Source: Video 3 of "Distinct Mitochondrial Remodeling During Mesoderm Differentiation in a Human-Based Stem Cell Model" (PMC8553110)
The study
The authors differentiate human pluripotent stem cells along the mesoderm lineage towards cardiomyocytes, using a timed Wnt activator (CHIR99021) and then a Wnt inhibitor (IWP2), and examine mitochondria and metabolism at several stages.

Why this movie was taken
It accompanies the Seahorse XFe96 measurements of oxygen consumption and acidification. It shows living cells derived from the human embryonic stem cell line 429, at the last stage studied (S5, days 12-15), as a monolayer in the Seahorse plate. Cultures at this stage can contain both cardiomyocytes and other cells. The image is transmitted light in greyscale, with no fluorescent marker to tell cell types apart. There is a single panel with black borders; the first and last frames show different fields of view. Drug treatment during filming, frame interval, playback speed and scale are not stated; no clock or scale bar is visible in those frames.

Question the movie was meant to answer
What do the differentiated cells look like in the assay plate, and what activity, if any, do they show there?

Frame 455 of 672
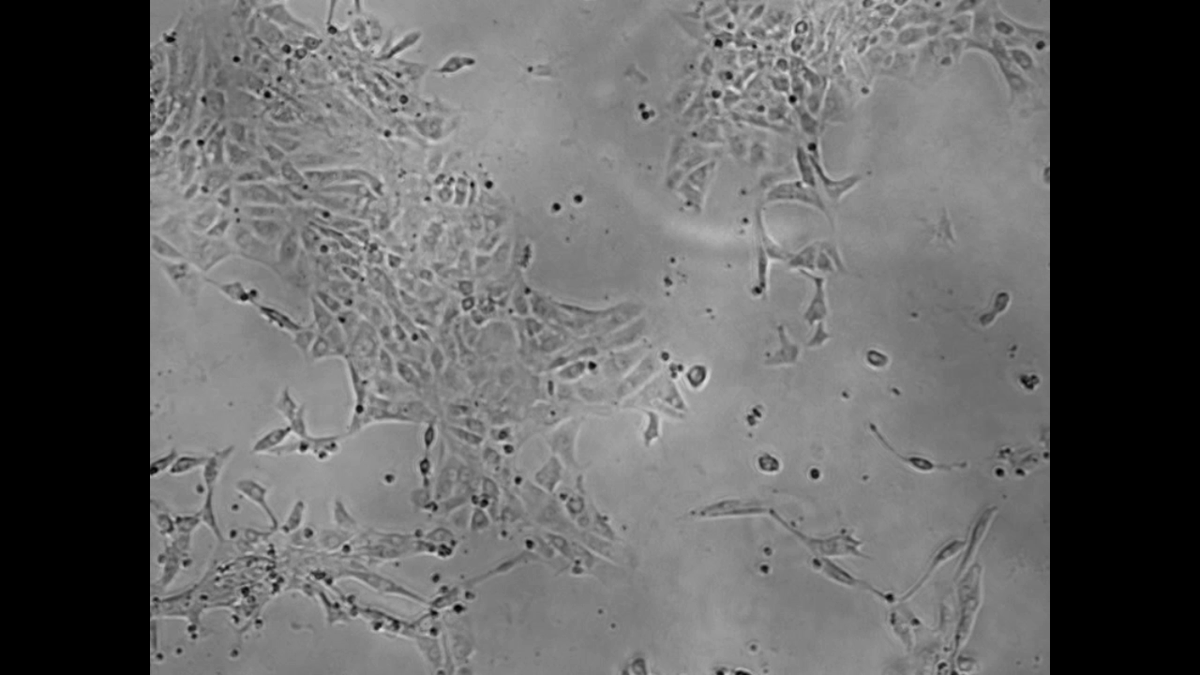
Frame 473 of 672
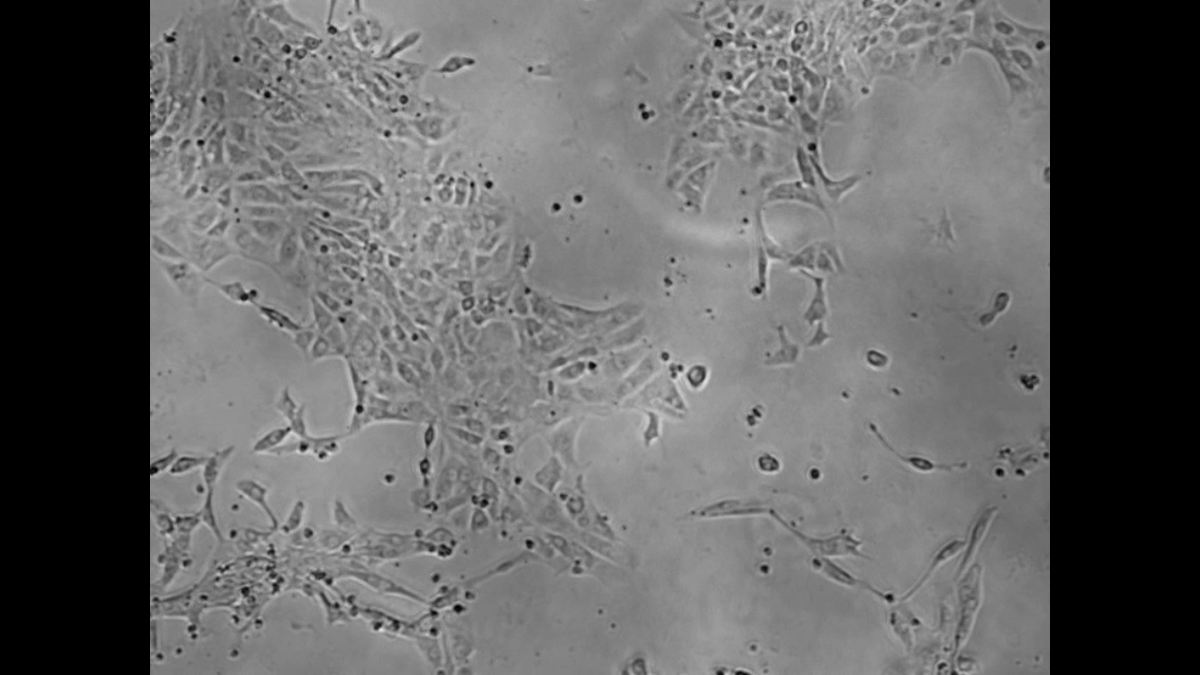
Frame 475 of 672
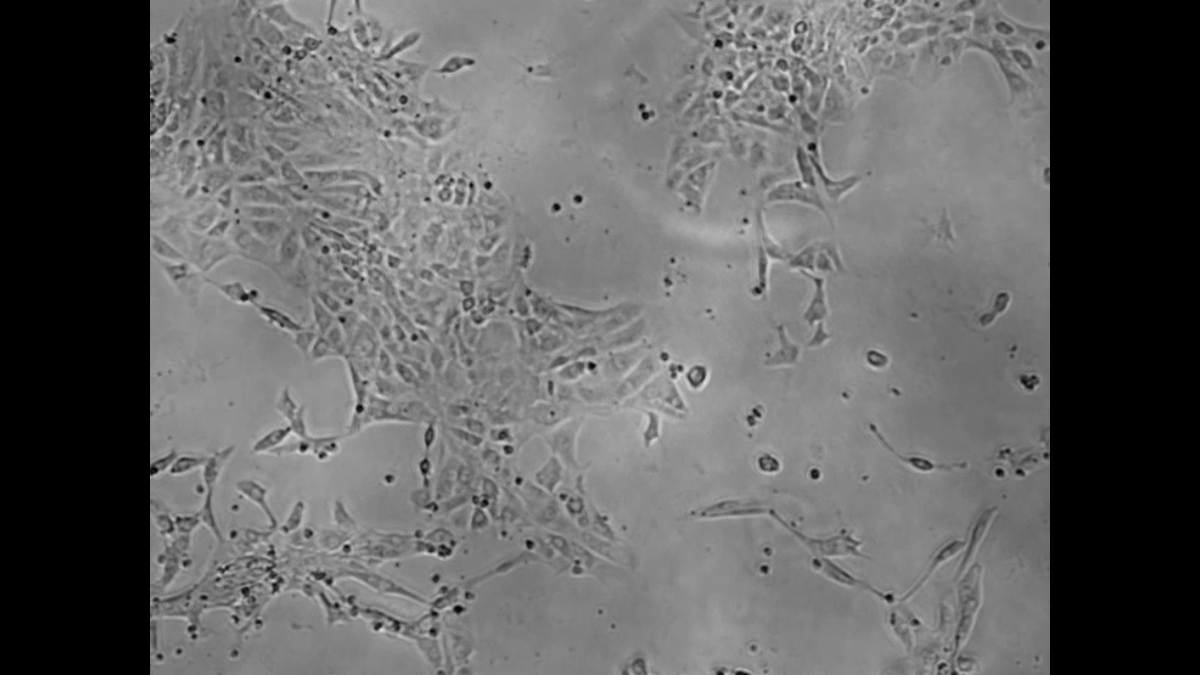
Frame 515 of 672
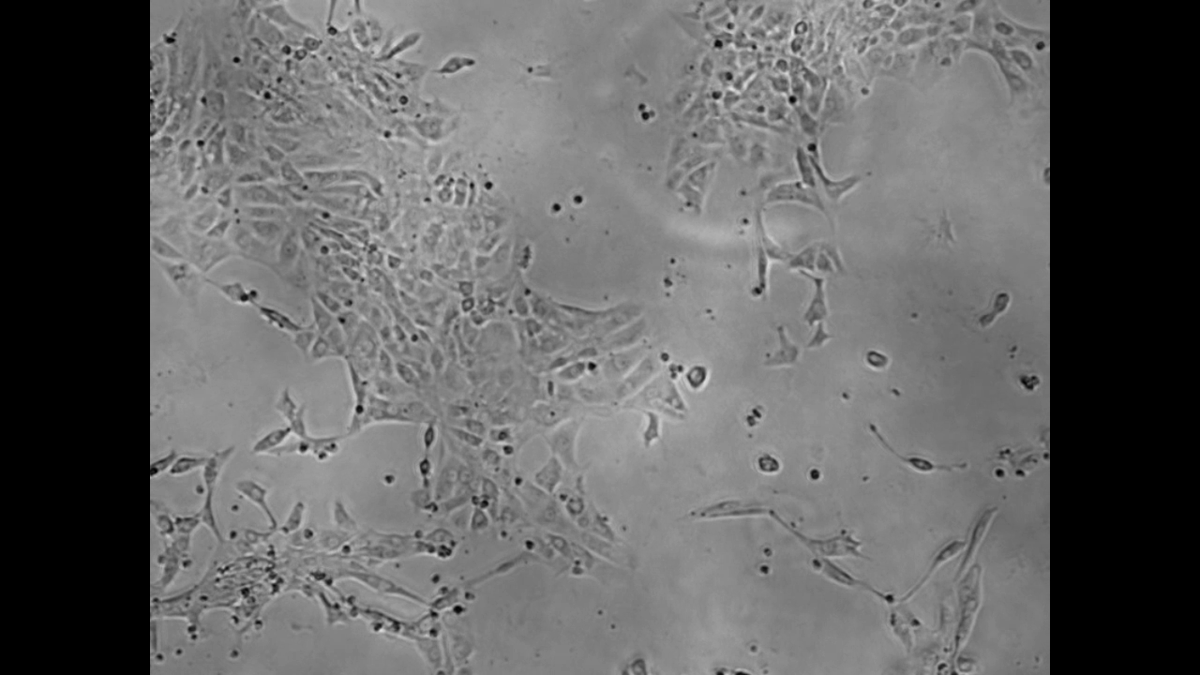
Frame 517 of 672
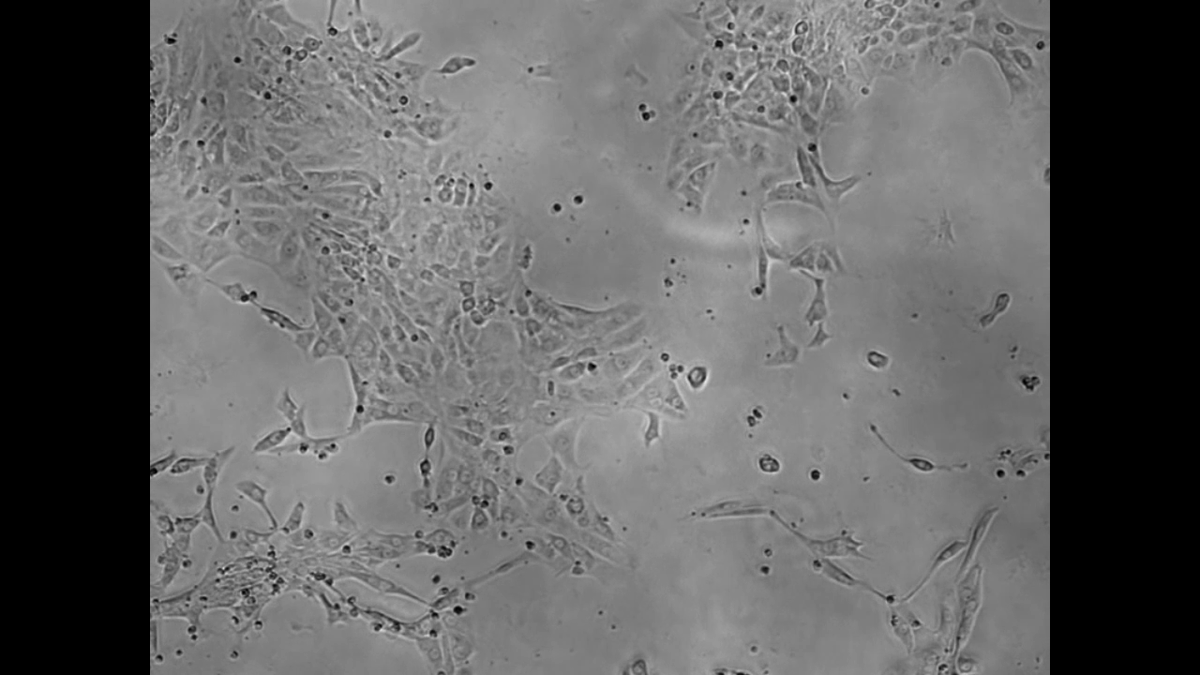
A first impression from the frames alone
A sparse strand keeps its own faster beat next to the sheet. Seen: in my interval notes the strand contracts near frames 441, 475, 507, 543, 579, 613 and 640. The sheet contracts near 475, 517, 559, 605 and 647. The strand therefore drifts through the sheet's cycle, and at times one relaxes while the other shortens. Established: without gap-junction contact, cardiomyocytes have to pace themselves. Inference: a short stretch of bare plastic isolates at least two pacemakers in one small area, so a single beat rate cannot describe the well.

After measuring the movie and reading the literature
Separate heart-cell islands beat at separate rates
In one field of one assay well, a thin strand of heart-like cells beats about a quarter faster than the large sheet next to it and drifts through its rhythm, as expected for cells that are not connected.

What could not be tested comes first. No calcium, voltage, connexin or cell-type marker exists for this field, and none of the three other movies gave a usable repeat. The claim therefore covers one strand and one sheet in one field of one well.

The cells were replated on Geltrex and in this field lie as islands with gaps between them. I followed the distance between the strand's left end and its dark node, and the inward movement of the sheet. Seven accepted strand beats began at frames 439, 473, 505, 541, 577, 609 and 637; five sheet beats at 475, 517, 557, 603 and 643. All six strand intervals (mean 33.0 frames) are shorter than all four sheet intervals (mean 42.0). An eighth strand rise, at a focus jump, was excluded; keeping it does not change the ranking. From frame 533, 16 sampled frames show only the strand contracted, 11 only the sheet and 5 both.

Compression is the main worry, because large frame changes recur about every 42 frames. But the strand's beats mostly fall between them, the sheet's vectors converge and relax, and none of 2,000 random patch pairs matched the strand's beat-locked movement.

An earlier clip shows the same field at half magnification. The strand again beats every 36 frames, at 263, 299, 335 and 371, and the sheet at 245, 263, 301 and 347. This supports two rhythms less cleanly. Two strand beats coincide with the sheet, the sheet is irregular, and hardly anything moves at 205-237. Brief or weak coupling is therefore not excluded.

The likely explanation is ordinary: groups of cardiomyocytes without contact pace themselves. I see no bridge at either magnification, but a thin process could be missed, and that the gap is the cause is inferred. The strand joins a small cluster below, which may hold its pacemaker.

A separate upper-right sheet drifts slightly against the main sheet, perhaps a third rhythm, but the lags are close to the timing error.

The source paper calls these cells functional and mentions synchrony only for Movies 1 and 2. Figures 1-3 and Supplementary Figure 4 plot no beating. The nearest paper opened, PMC8178324, reports different beat intervals in isolated and clustered human ES cardiomyocytes. What remains is one more instance, side by side in a metabolic assay well: real, expected and of low interest. Any effect on oxygen consumption is untested.

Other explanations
1. Codec or keyframe artefact (about 4%). For: large frame changes near 475, 517, 559, 603, 643, about 42 apart like a keyframe interval, and step-like motion; the still period 205-237. Against: most strand events fall between those frames, sheet vectors converge and relax, debris stays still, random patches do not reproduce it.
2. Stage shake or focus drift (under 2%). For: jumps at 475-517, one excluded strand rise. Against: strand-only and sheet-only frames after 533.
3. Weak or intermittent coupling through a process too thin to see, such as ratio or brief locking (about 8%). For: near-coincident beats at 263, 299 and 473. Against: phases spread over the cycle. Twelve beats cannot exclude it.
4. Passive pulling by a neighbour (about 1% for the sheet). Against: both strand ends approach each other and are still at sheet beats. Pulling by the attached small cluster is possible and would still be a separate rhythm.

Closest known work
Nearest: PMC8178324 (passages opened). Isolated single hES-cardiomyocytes have dispersed interbeat intervals, compared with clusters in video; joined clusters synchronise. Same: human ES cardiomyocytes, separate groups with separate rhythms. Differs: separate dishes and agarose wells, many cells, known times. Left as new here: only that one strand and one sheet do this side by side in a Seahorse well.
PMC517946 (passages opened): two isolated rat myocytes beat independently and synchronise by 90 min after contact.
PMC3123623 (passages opened): uncontacted cardiomyocytes are uncorrelated; a fibroblast bridge synchronises them, with asynchronous spells. Relevant to rival 3.
PMC7595118 (abstract only): the authors' 96-well method. One search on beat heterogeneity in Seahorse wells found none.

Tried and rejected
Wide-window flow against one reference was dominated by focus and shift jumps. The idea that the 42-frame sheet rhythm was only keyframes was rejected. The 517-521 strand rise was excluded as a focus artefact; keeping it does not change the ranking. An unsigned whole-strand motion trace gave strand times 469, 521, 573, 603, 643, which do not match the beats; it was searched in windows set for the sheet and is too noisy, so signed end-to-end shortening was used. Sinusoid fits are modest: strand R2 0.46, sheet 0.57; 0.33 and 0.29 in the second clip. ICA of Video 4 gave no clean rhythm. Beats per minute not calculated: frame rate unknown.

